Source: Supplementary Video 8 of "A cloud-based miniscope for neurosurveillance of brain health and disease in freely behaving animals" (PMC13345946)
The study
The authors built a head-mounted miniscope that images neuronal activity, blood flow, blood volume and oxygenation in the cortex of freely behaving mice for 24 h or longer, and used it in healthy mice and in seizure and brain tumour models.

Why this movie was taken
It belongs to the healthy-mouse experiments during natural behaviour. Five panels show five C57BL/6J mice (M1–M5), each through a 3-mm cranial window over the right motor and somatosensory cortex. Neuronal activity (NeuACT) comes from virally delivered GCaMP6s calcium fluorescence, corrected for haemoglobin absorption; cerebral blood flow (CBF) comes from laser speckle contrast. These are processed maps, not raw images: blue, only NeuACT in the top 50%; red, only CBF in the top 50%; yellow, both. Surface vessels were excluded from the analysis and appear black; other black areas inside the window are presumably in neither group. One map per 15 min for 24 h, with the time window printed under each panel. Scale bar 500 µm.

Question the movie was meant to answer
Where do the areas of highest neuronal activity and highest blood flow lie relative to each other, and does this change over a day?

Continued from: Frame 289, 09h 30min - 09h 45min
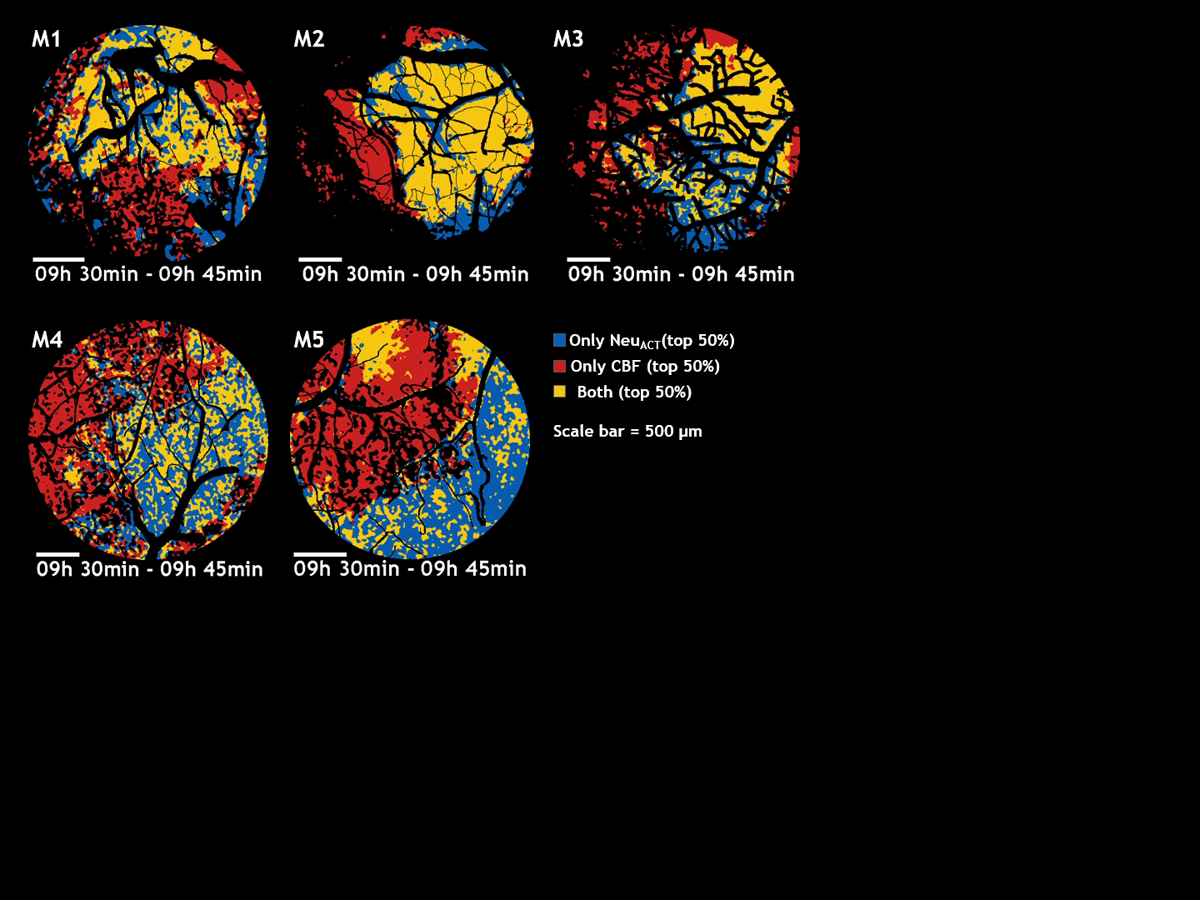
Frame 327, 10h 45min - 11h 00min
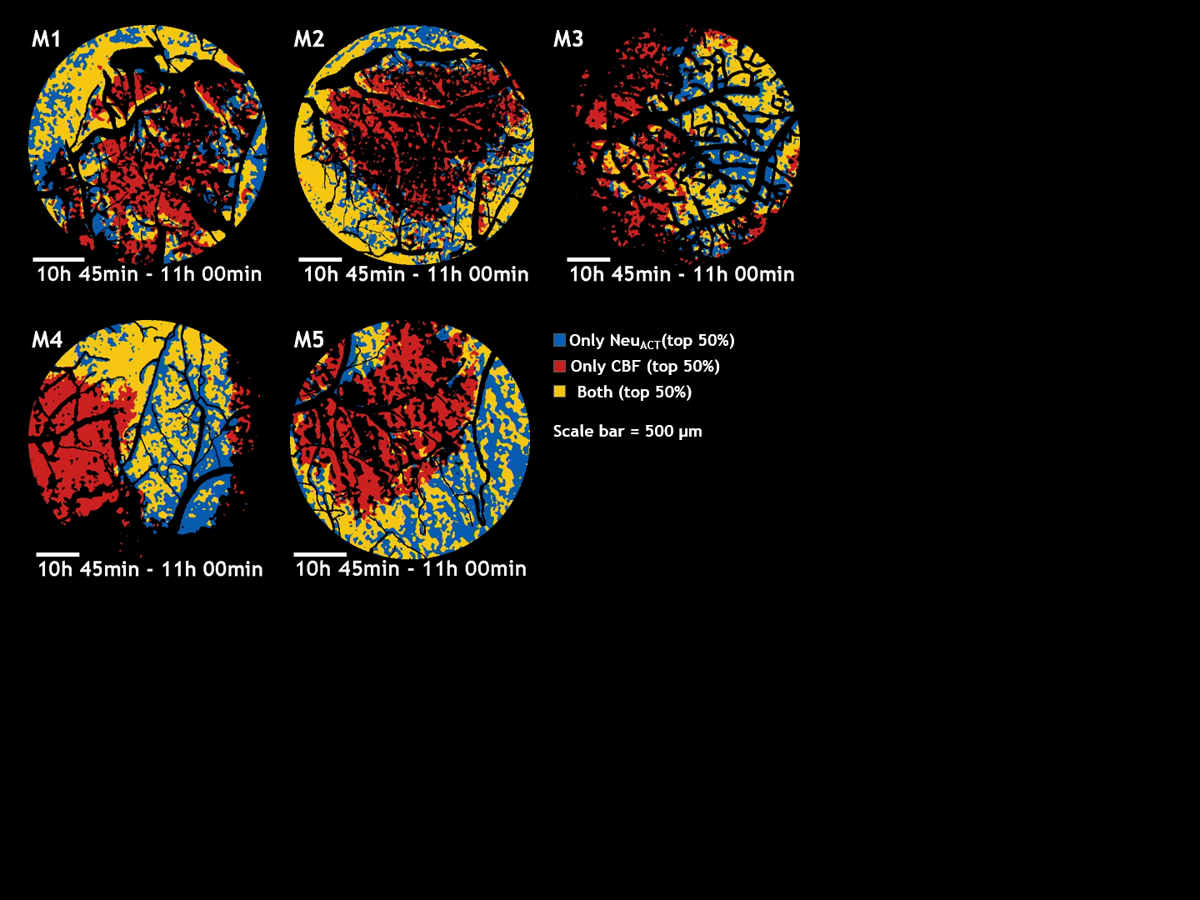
The cortex switches reversibly between layouts. M2's shared core survives four more windows, then in one step activity and much of the top-ranked flow shift to the rim, leaving a core of flow-only tissue and tissue in neither half. M1 likewise re-forms its central shared territory before activity retreats to the rim. M4 settles into flow-only, shared and active sectors, breaks into a fine mixture for one window, then regains almost the same layout, supporting recurring states. M3's activity crosses to the opposite flank, scatters and returns.

M5's activity moves centrally while its lower tissue becomes strongly flow-only, then returns to the lower and outer cortex. Its flow layout changes little through this, so it still looks steadier than its firing; only in M2 do both rankings reverse together.

M2's switch coincides with a change of state: the recording of the same mouse scores it as intermediate or running while the core lasts and minimally mobile in the last window. The rim probably appears because the core loses its movement-related activity, not because rim neurons become unusually active. Raw images of the same mouse (Supplementary Video 6) stay aligned and similarly sharp over the session, so a focus shift is unlikely there.

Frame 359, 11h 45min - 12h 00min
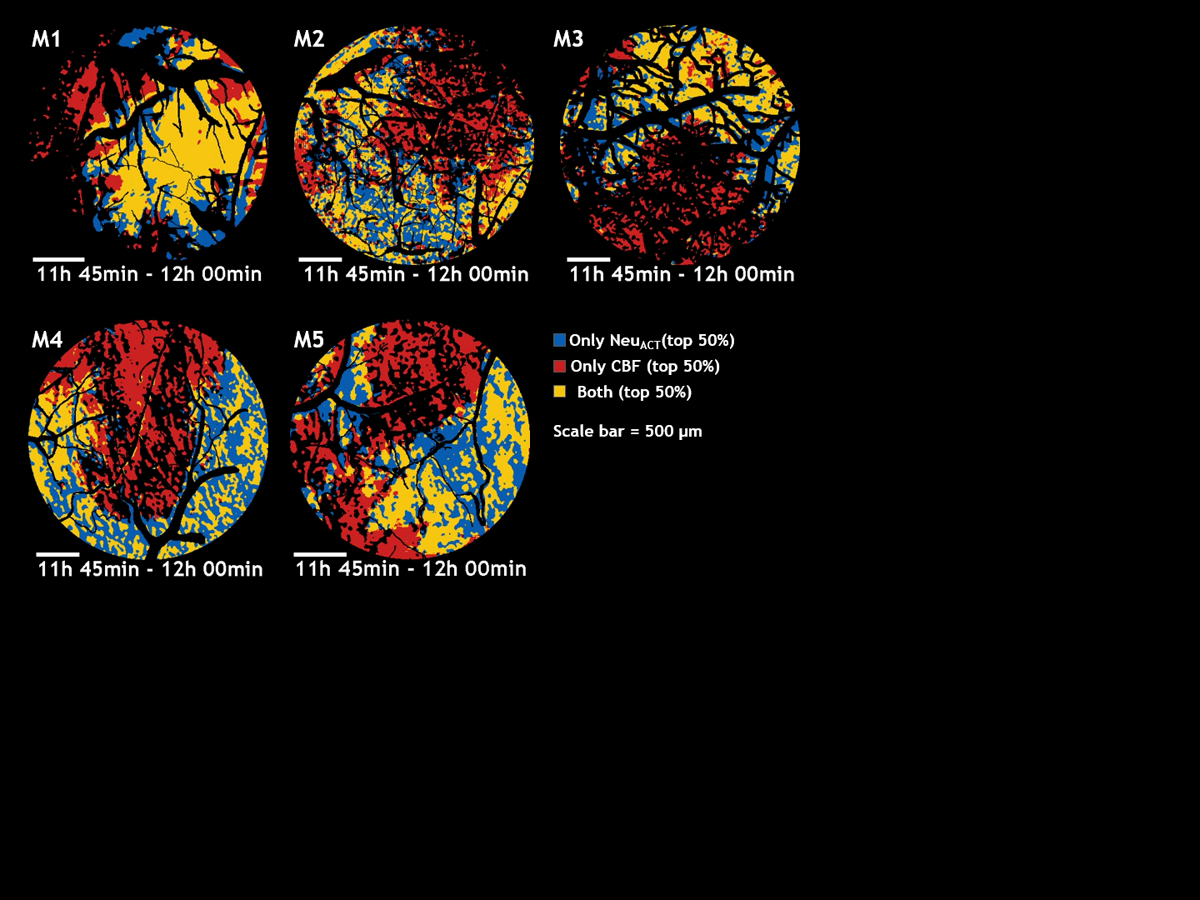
High activity changes territory while high flow often stays distributed across the cortex, most clearly in M5. There, activity leaves the lower tissue for the upper half within one window, then returns, while both halves keep patches of top-ranked flow. This supports my view that M5's perfusion layout is steadier than its firing, and supports recurring layouts.

M1 holds its active rim for one window, breaks into a mixture, then regains a nearly solid central territory where activity and flow coincide; it persists for two windows. M2's ring fragments without restoring its old shared core, and the recording of the same mouse scores it as minimally mobile throughout, so the missing core fits continued rest. M3 and M4 hold their layouts for most of the hour: M3's shared territory then swings to the upper half, and M4's central activity gives way to flow-only tissue between two active flanks.

Behaviour or arousal probably redirects firing over partly fixed vascular supply. This is supported by recorded behaviour in M2 and is a guess for the other four.

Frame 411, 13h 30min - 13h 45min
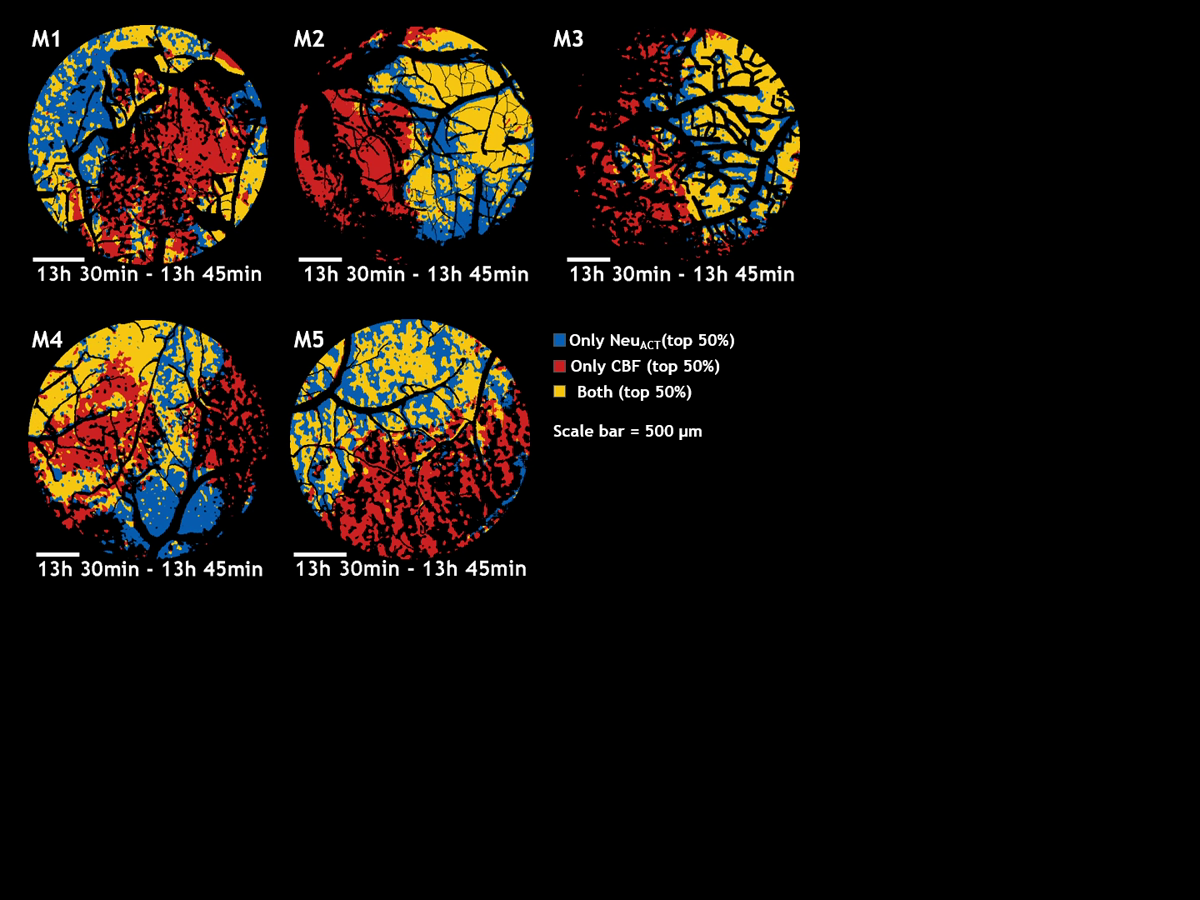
Most of these cortices hold one activity-flow layout for an hour or more, then reorganise. M1's shared core lasts five more windows and is eroding in the sixth, before activity moves to the rim around a flow-only centre, a layout it has used before. M2's activity moves to one flank for a window, then regains a compact shared core facing flow-only tissue. After one mixed window that core returns and persists, so its loss was not lasting.

M5's lower territory holds until activity passes through the middle to the upper half, leaving flow-only tissue below. M4 holds three sectors, breaks into a mixture, then gains activity in part of its flow-only flank while the opposite flank loses it. M3's activity lines one flank and the lower rim, then crosses over and largely merges with high flow.

Sustained states, ending in switches, probably explain this over partly fixed vascular supply. M2 gives the best evidence: the recording of the same mouse scores it as minimally mobile for most of the first window, intermediate as the core appears, still again in the mixed window, and intermediate or running from 12h 45min as the core persists. Behaviour is not shown for the others.

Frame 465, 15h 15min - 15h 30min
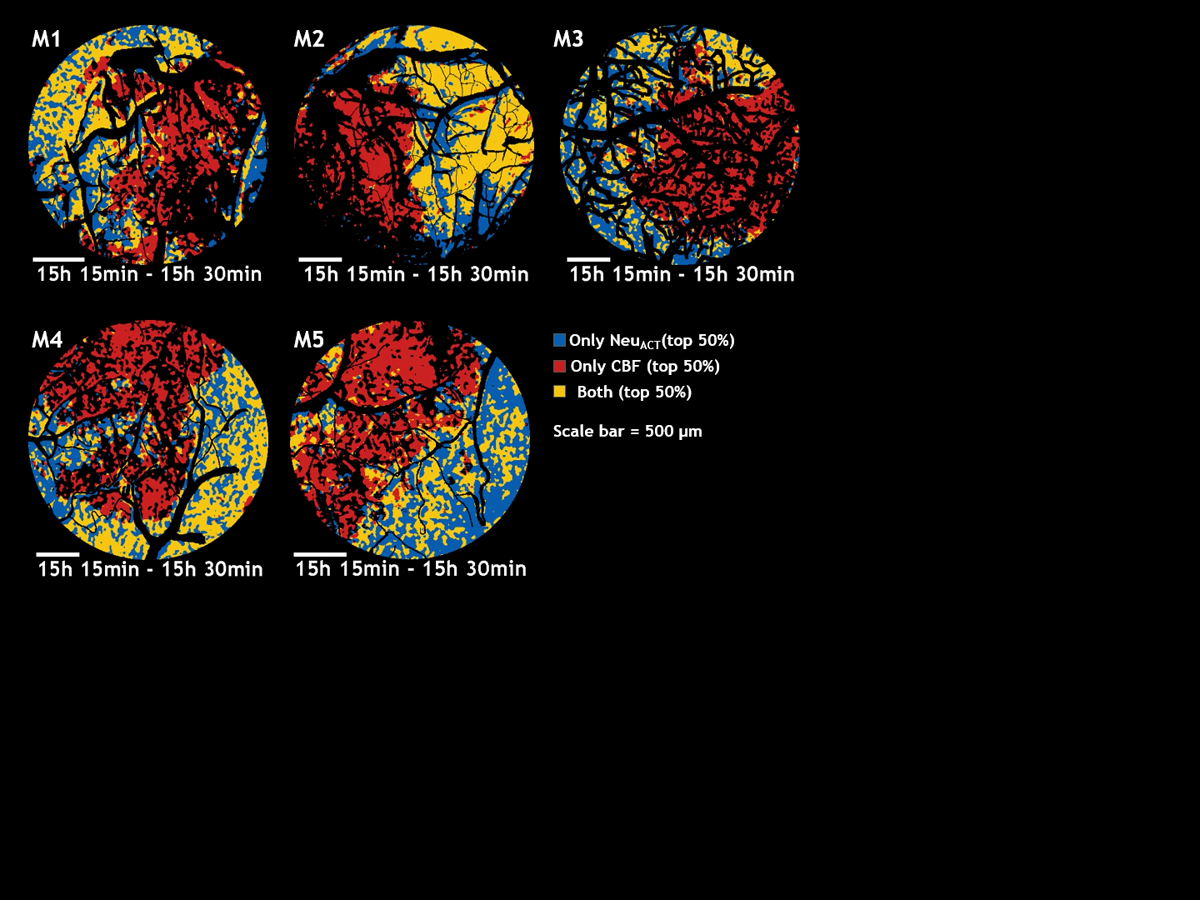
M1 and M4 switch between two opposite layouts, with their most active neurons either in a compact territory or around a flow-only centre. M1 keeps its active rim until activity and flow share the centre for two windows; the next maps show a mixture, then a looser rim. M4's activity moves to the rim for two windows, returns to its upper and central tissue, and in the last step leaves the upper half flow-only. Both layouts have appeared before, supporting recurring states.

M3's activity and flow converge strongly before separating in one step, leaving activity along the upper and opposite tissue. M5's shared upper territory becomes more solid, moves to the outer flank for one window, returns, and then gives way to lower and outer activity below flow-only tissue. M2's shared core holds throughout, and the recording of the same mouse scores it as intermediate or running throughout, so sustained movement can sustain a layout for well over an hour.

Arousal or behaviour may likewise redirect firing in the other mice while vascular supply sustains high flow elsewhere: at several of these reversals activity changes sides but the flow layout changes much less.

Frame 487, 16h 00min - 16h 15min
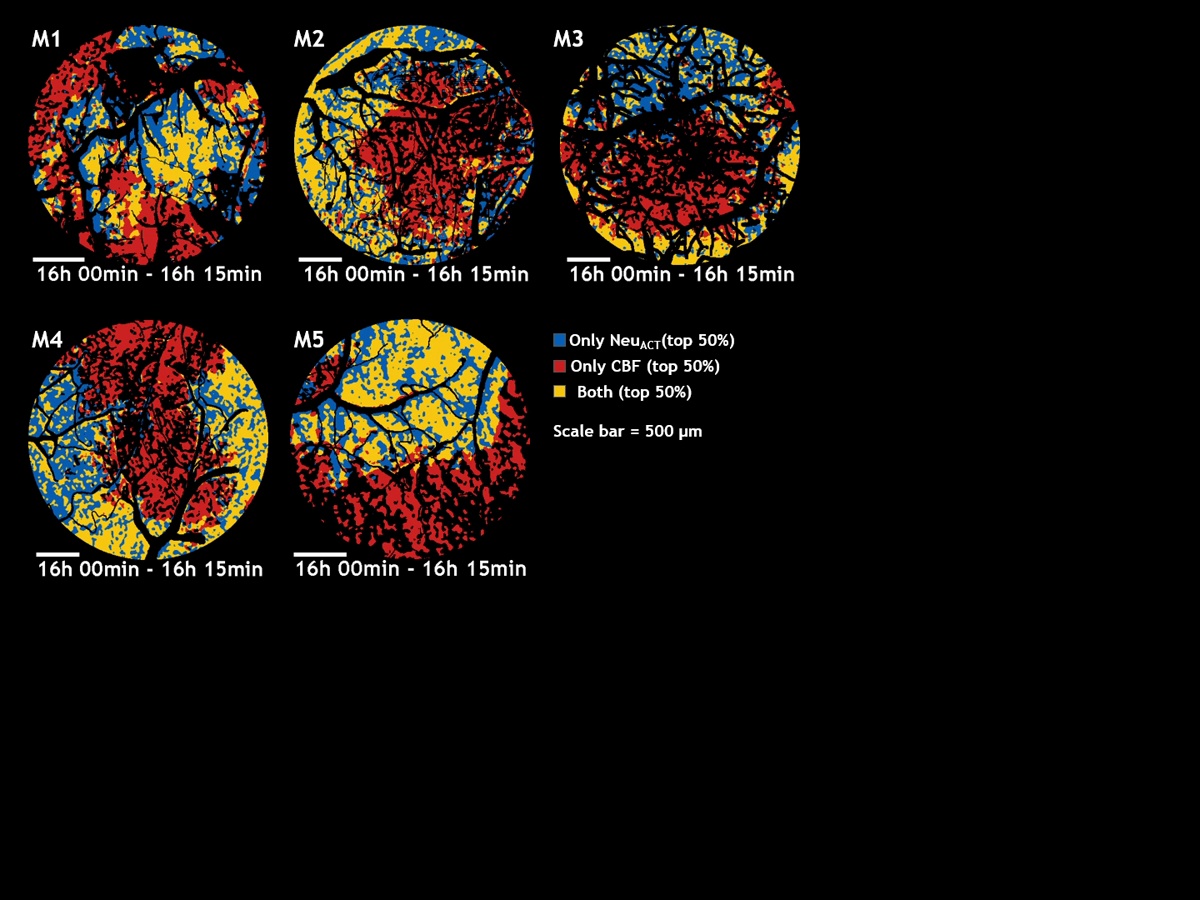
Sustained firing swaps sides within single 15-min steps while much of the cortex stays well perfused, as M5 shows best. Its activity jumps from the lower to the upper half, which was already rich in flow, and the lower tissue becomes flow-only. One upper patch stays flow-only for two windows before activity joins it, again suggesting that vascular supply holds perfusion while firing moves.

M2's prolonged shared core survives two more windows, then gives way in one step: activity shifts to the opposite flank and rim, and the former core becomes flow-only or falls in neither half. M1 returns from an active rim to central activity, supporting recurring layouts. M3's activity crosses the window, fills the upper half with high flow, then partly separates again. M4's moves downward, then onto both flanks around flow-only tissue.

State changes probably redirect firing. In M2 the switch accompanies one: the recording of the same mouse scores it as intermediate while the core survives and mainly minimally mobile once activity ranks highest on the flank and rim. Its raw images (Supplementary Video 6) do not lose sharpness in a way that would make a focus shift the better explanation.

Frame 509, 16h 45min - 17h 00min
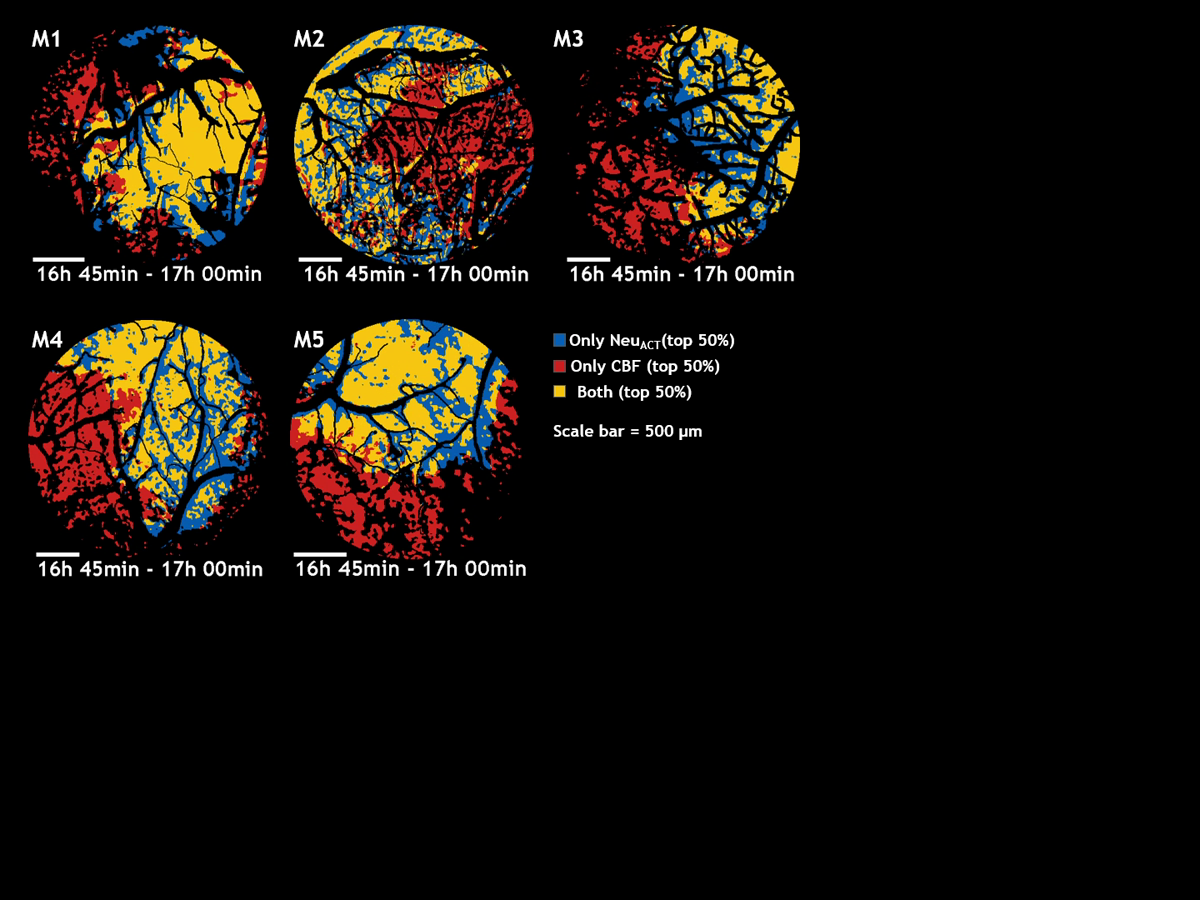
Activity and flow gather into broad shared territories in four mice, with M2 the exception. M1's firing first moves to the upper flank and rim around a flow-only centre, then returns within one step to an almost solid central territory shared with high flow. That repeats its recurring centre-rim switch.

M4's activity leaves the outer flank in one step and enters upper and central tissue already rich in flow, then stays for three windows. The vacated flank becomes flow-only, so perfusion rank rises there in places as firing rank falls, the opposite of simple neurovascular coupling. M3's activity scatters, gathers with flow in the lower half, then swings to one side. M5 largely holds its layout. M2's active rim around a flow-only core also persists, and the recording of the same mouse scores it as mainly minimally mobile, so the rim looks like its resting layout and not a passing disturbance.

Sustained arousal or behaviour, acting over partly fixed vascular supply, probably explains both holding and switching, though only M2's behaviour is known. Because both signals are ranked, M4's rise in flow rank may reflect a fall elsewhere.

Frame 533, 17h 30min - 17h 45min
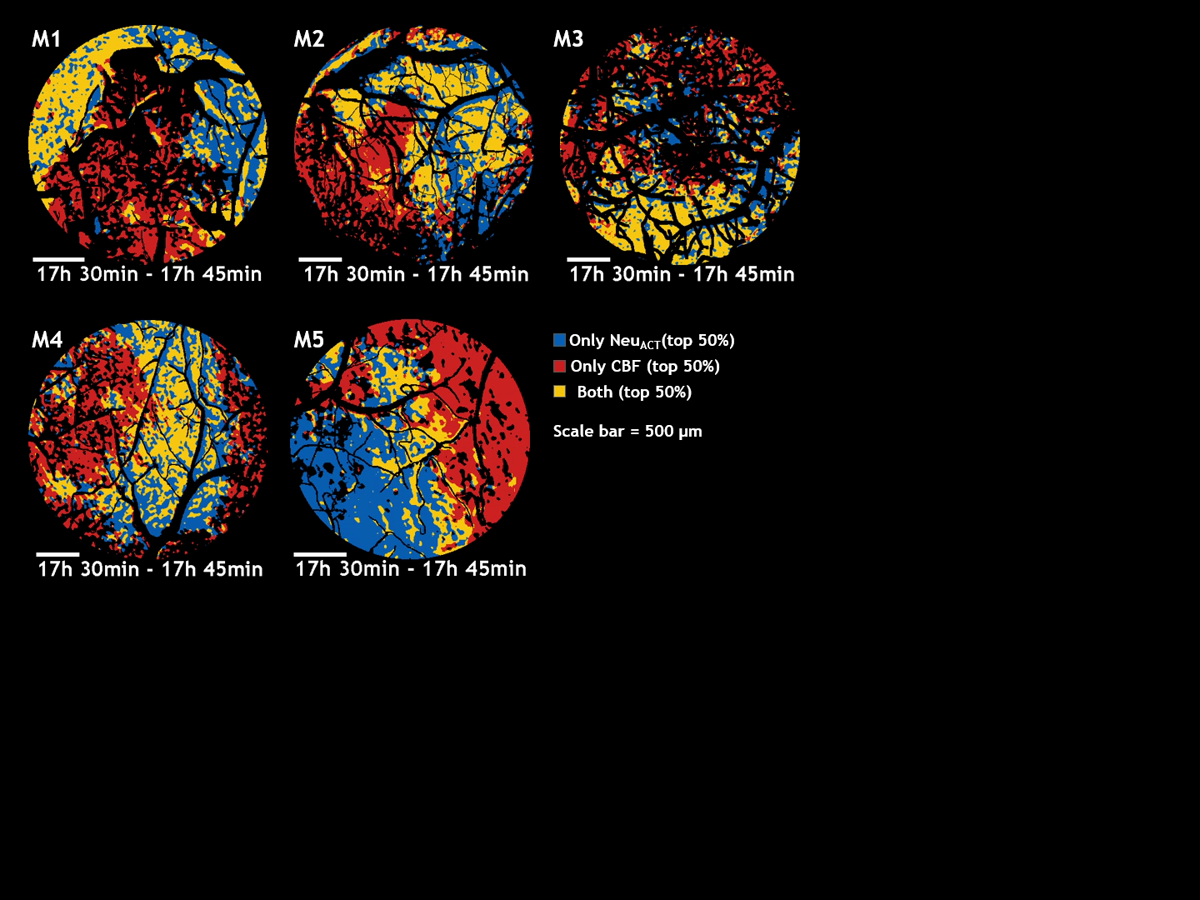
High activity and high flow pull apart in M5 until they hold largely opposite territories, with only about 30% of its active tissue also high in flow. Its upper tissue first drops to mostly flow-only in one step, partly regains activity, then loses much of it again. By the last window activity without top-ranked flow fills the lower inner cortex, and flow-only tissue covers the outer flank and top. Much of the newly active tissue was flow-only before, so its flow rank fell as its firing rank rose; this is an exception to the steadier perfusion layout M5 has shown.

M1's shared core survives two windows before activity retreats to the rim, while M2's flow-only core regains shared activity in that same last step, as the recording of the same mouse scores a return from minimal mobility to movement. M4's activity moves outward, then returns centrally; M3's climbs, scatters and re-forms with flow below.

State changes could redirect firing and vascular tone separately, but M5's broad opposing gradients also fit uneven illumination, which the rank maps cannot exclude.

